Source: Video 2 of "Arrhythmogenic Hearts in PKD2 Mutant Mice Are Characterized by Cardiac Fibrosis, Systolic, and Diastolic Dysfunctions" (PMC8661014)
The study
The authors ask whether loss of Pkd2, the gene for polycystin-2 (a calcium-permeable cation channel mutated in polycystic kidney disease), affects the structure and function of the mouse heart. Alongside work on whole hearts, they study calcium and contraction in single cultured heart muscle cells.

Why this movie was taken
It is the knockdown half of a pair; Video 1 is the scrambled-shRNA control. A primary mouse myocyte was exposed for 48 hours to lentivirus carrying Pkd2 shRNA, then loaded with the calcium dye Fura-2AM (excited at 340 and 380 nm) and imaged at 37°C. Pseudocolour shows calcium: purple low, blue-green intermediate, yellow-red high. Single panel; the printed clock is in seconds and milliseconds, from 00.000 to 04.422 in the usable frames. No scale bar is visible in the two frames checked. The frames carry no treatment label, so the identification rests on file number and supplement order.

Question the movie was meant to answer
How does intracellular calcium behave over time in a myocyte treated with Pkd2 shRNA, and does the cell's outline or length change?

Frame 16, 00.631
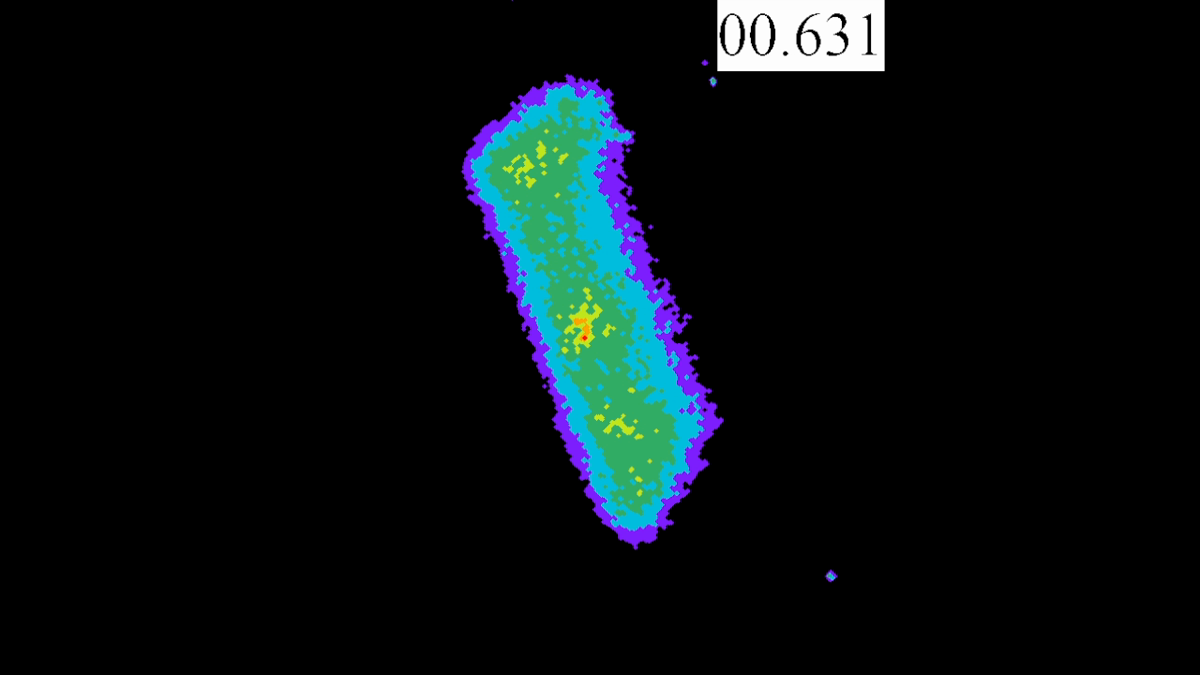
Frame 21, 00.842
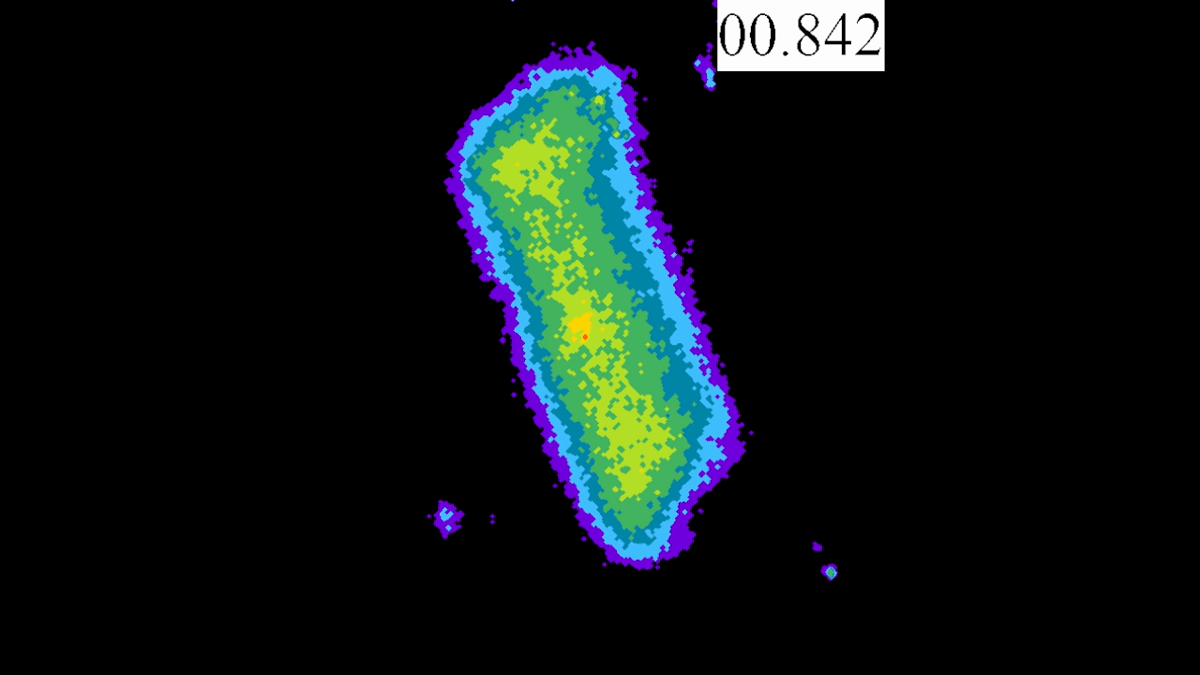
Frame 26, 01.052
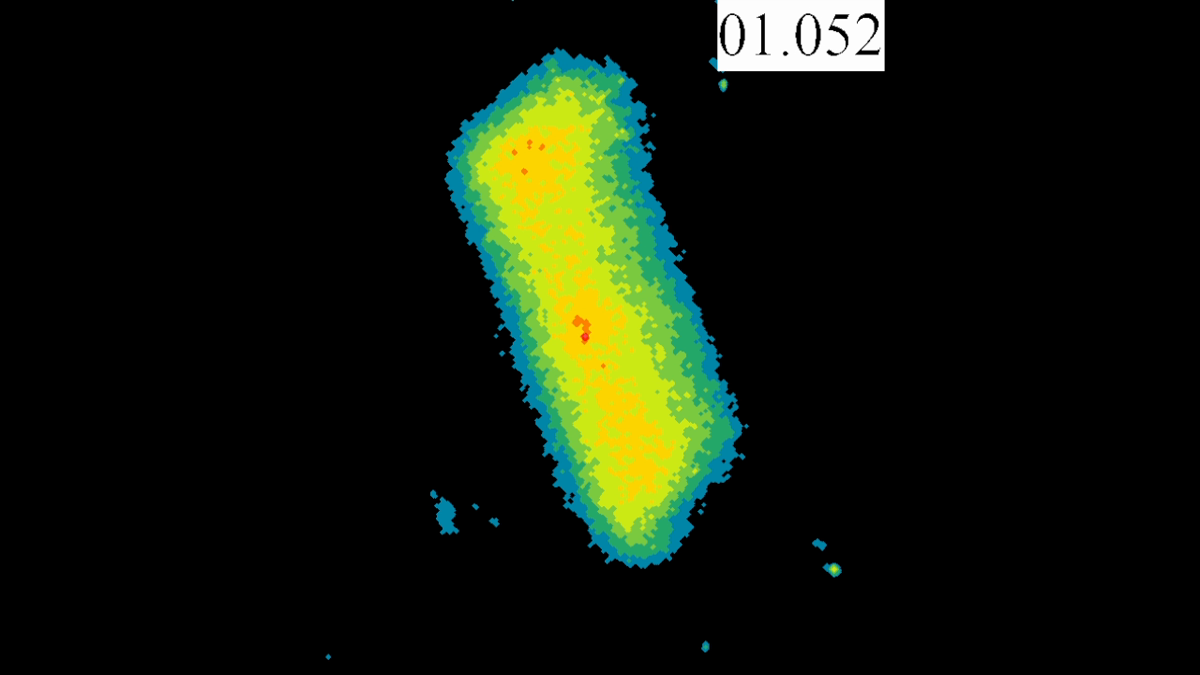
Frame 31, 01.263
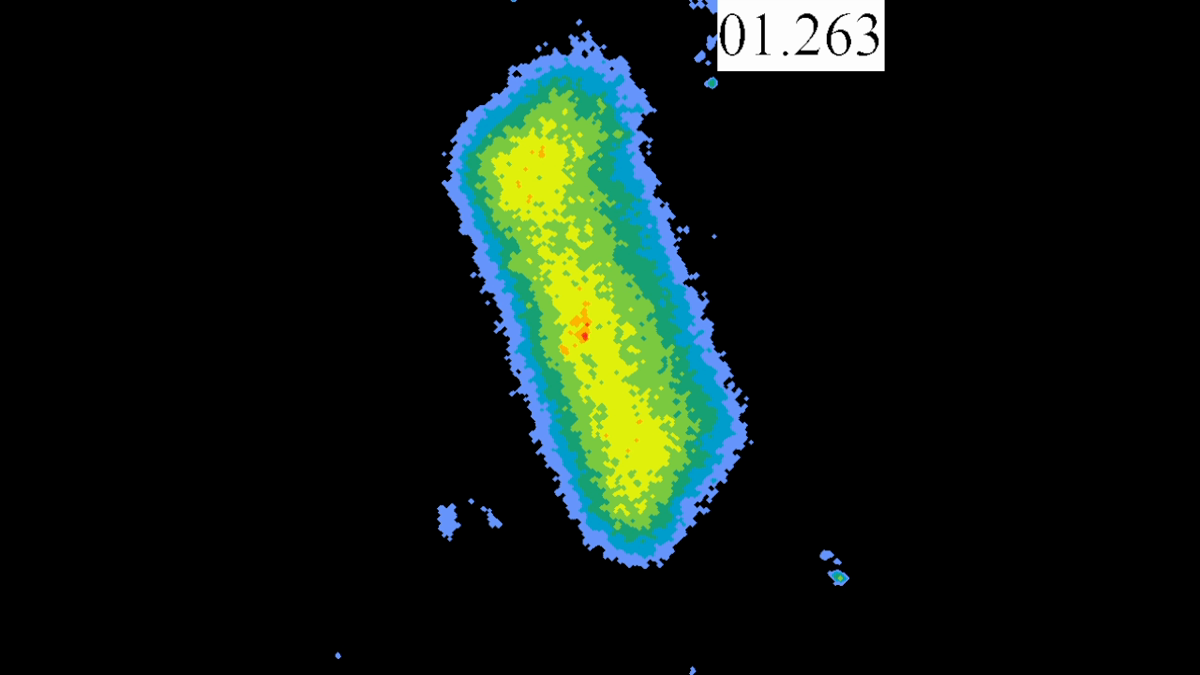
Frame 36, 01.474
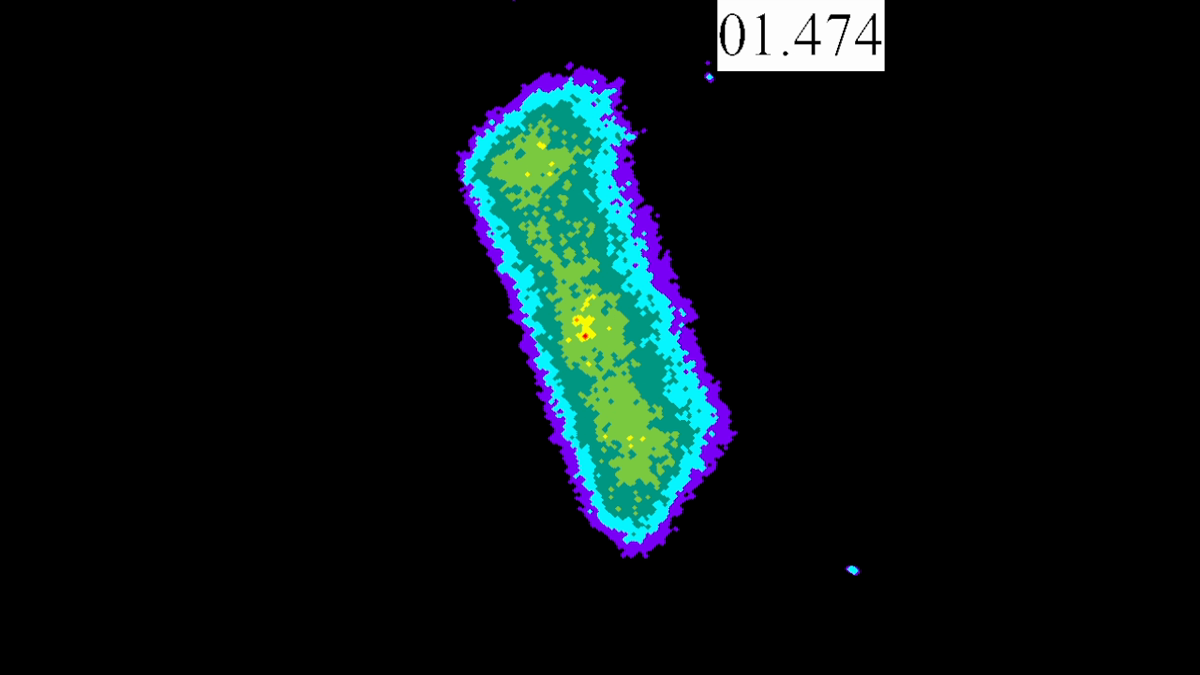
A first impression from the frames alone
The transients are nearly mirror-symmetric in time, unlike a normal heartbeat transient. Seen: the second event goes up and down through matching display states. 03.158 resembles 04.001, 03.369 resembles 03.790, and 03.580 is the top. The first event also falls through these states (01.052, 01.263, 01.474). Each event has 1.263 s between its last low frame before and first low frame after, centred on 01.052 and 03.580, and the centres are 2.527 s apart. Known: an adult mouse transient normally rises in tens of milliseconds and decays more slowly under SERCA and the sodium-calcium exchanger, so it is strongly asymmetric. Inference: a near-symmetric hump suggests frame averaging or smoothing of a faster event, slow indicator or ratio acquisition, or a truly slow release that builds and stops gradually. The earlier notes stress a plateau with a sharp drop. The abrupt step from low to several levels appears at onset as well as offset, so the sharp drop may be a display threshold and not a special shut-off of release.

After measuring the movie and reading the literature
Symmetric calcium humps also appear in control cell
The calcium signal in this Pkd2-knockdown heart cell does rise and fall about equally slowly on screen, but so does the one control cell, the colours appear to be rescaled from image to image, and the paper's plotted trace has another shape, so the symmetry cannot be credited to the gene and its cause is unresolved.

A mouse heart cell normally releases calcium within tens of milliseconds and clears it more slowly, so a hump that rises as slowly as it falls would be odd (established knowledge). The deciding test, raw 340 and 380 nm traces with acquisition settings, cannot be run here; what follows stops short of a cause.

The humps are there. The knockdown movie holds 22 separate images, 0.21 s apart. In 2 of 2 events the cell core climbs for three image steps and falls for three, with half-rise/half-decay of 0.43/0.46 and 0.44/0.42 s. The mirror is inexact: same-palette pairs differ by 0.03-0.05 of the colour scale and the events lean in opposite directions.

The scrambled control is the key comparison. Its 2 of 2 events, in one cell, are also near-symmetric, five steps up and five down. That speaks against a Pkd2 effect, though with one cell per condition. The multicellular Videos 3 and 4 do not show the ramp by a crude measure.

The colours need caution. If colours are evenly stepped within an image, only one of 5.2 billion assignments tried fits the knockdown palettes, and its step changes between images, finest at the peaks. The control shows the same trend. Equal colours therefore need not mean equal signal. De-scaling makes the knockdown events nearly straight ramps and shrinks the abrupt first step of event 1, supporting the reader's view that sharp edges are partly display. It turns the control into a sharper cusp with a modestly slower fall. But it does not remove the slow rise in either cell, which counts against display as the whole answer.

An ordinary fast transient, undersampled, should rise in one to two images. A 0.6 s running average partly mimics the knockdown movie, but the control would need a longer window and then rise more slowly than it fell, which it does not. A genuinely slow event remains a serious rival (0.3).

The paper plots this experiment in Supplementary Figure 2a. Beat intervals agree with the movies, and its upstroke is also slow, but calcium then falls far below rest, unlike the hump on screen. The passages read give no frame rate, filter or scale and do not discuss kinetics. Supplementary Figure 1 shows infected adult myocytes, without kinetics. PKD2 knockdown in human stem-cell cardiomyocytes is reported to slow calcium decay; this movie cannot test that.

Conclusion: a real feature of the displayed movie, shared with the control cell, more likely than not set by acquisition, processing or display (0.55), and of low interest as biology.

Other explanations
1. Truly slow release and removal in cultured myocytes of both groups (0.3). For: 4 of 4 events, survives de-scaling, slow rise in the plotted trace. Against: image-by-image rescaling; the plot dips far below rest where the movie shows none.
2. Fast transient merely undersampled (0.05). Simulated 20-ms-rise transients at this sampling rise in 1.0-1.6 images on average, against 3 and 5 seen; the same test does detect asymmetry (decay/rise 1.1-3.4 for near-instant exposure).
3. Fast transient through a running average (0.15, a subset of the best explanation). A 0.63 s window with tau 0.3 s gives 3.0 images up and decay/rise 0.80 (0.44-1.37), compatible with the knockdown movie's half-times but 4.0 images down against 3 seen. The control would need about 1.05 s, predicting 0.21-0.64 (medians) against 1.1-1.3 measured. Different filters per file were not tested.
4. Knockdown-specific slowing (0.05). Against: the one control cell is as symmetric, with a longer event (about 2.0 s against 1.26 s, base to base).
5. Rescaling and thresholding exaggerate the abrupt steps (0.7, a contributor). The first step is +0.25 then +0.10 in colour position, but +1.6 then +1.6 in levels; any tail under one level is invisible. Against: event 2 de-scaled still starts with a sizeable step (+2.1, then +2.4).
6. Reversed or pasted frames (0.01): no support.

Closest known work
Nearest: PMC8661014, the source (opened): plots the same experiment, same intervals, different waveform, no comment on symmetry. What is left over is only the mismatch in shape between movie and plot, and the image-by-image scaling.
PMC13039962 (opened, passages): PKD2 knockdown in human stem-cell cardiomyocytes reduces calcium transients and slows decay, attributed to lower SERCA activity. Same gene loss; different species and dye; no symmetry claim in passages read.
PMC8260473 (opened, passages): CalTrack; low frame rates reduce accuracy for the start and fast phase of a transient. Closest general reason for caution.
PMC4833351 (opened, passages): Pkd2+/- mouse hearts, reduced SERCA2A at 1 month; no matching waveform found.
PMC3466138 (opened, passages): mouse-heart fura-2 at 500 Hz per wavelength with single-exponential decay fits; the normal contrast.
PMC4785612 (abstract only): calcium leak slows transient decay; not tested here.

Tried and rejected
Knockdown specificity: not supported, control shows the same (one cell).
Rescaling alone as the source of symmetry: rejected, symmetry remains after de-scaling in both movies. The control decode is approximate: neighbouring step values fit almost as well and the second peak has only one usable colour.
A fixed colour scale: rejected for Video 2 under the equal-step assumption.
Simple undersampling: rejected; one averaging window for both files: disfavoured.
Reversed or duplicated images: no support.
Outline length as a contraction measure: unusable, the visible mask grows with signal (long axis about 446-472 px at rest, 540-550 px near peak).
Literature search for display-rescaling artefacts: nothing relevant.

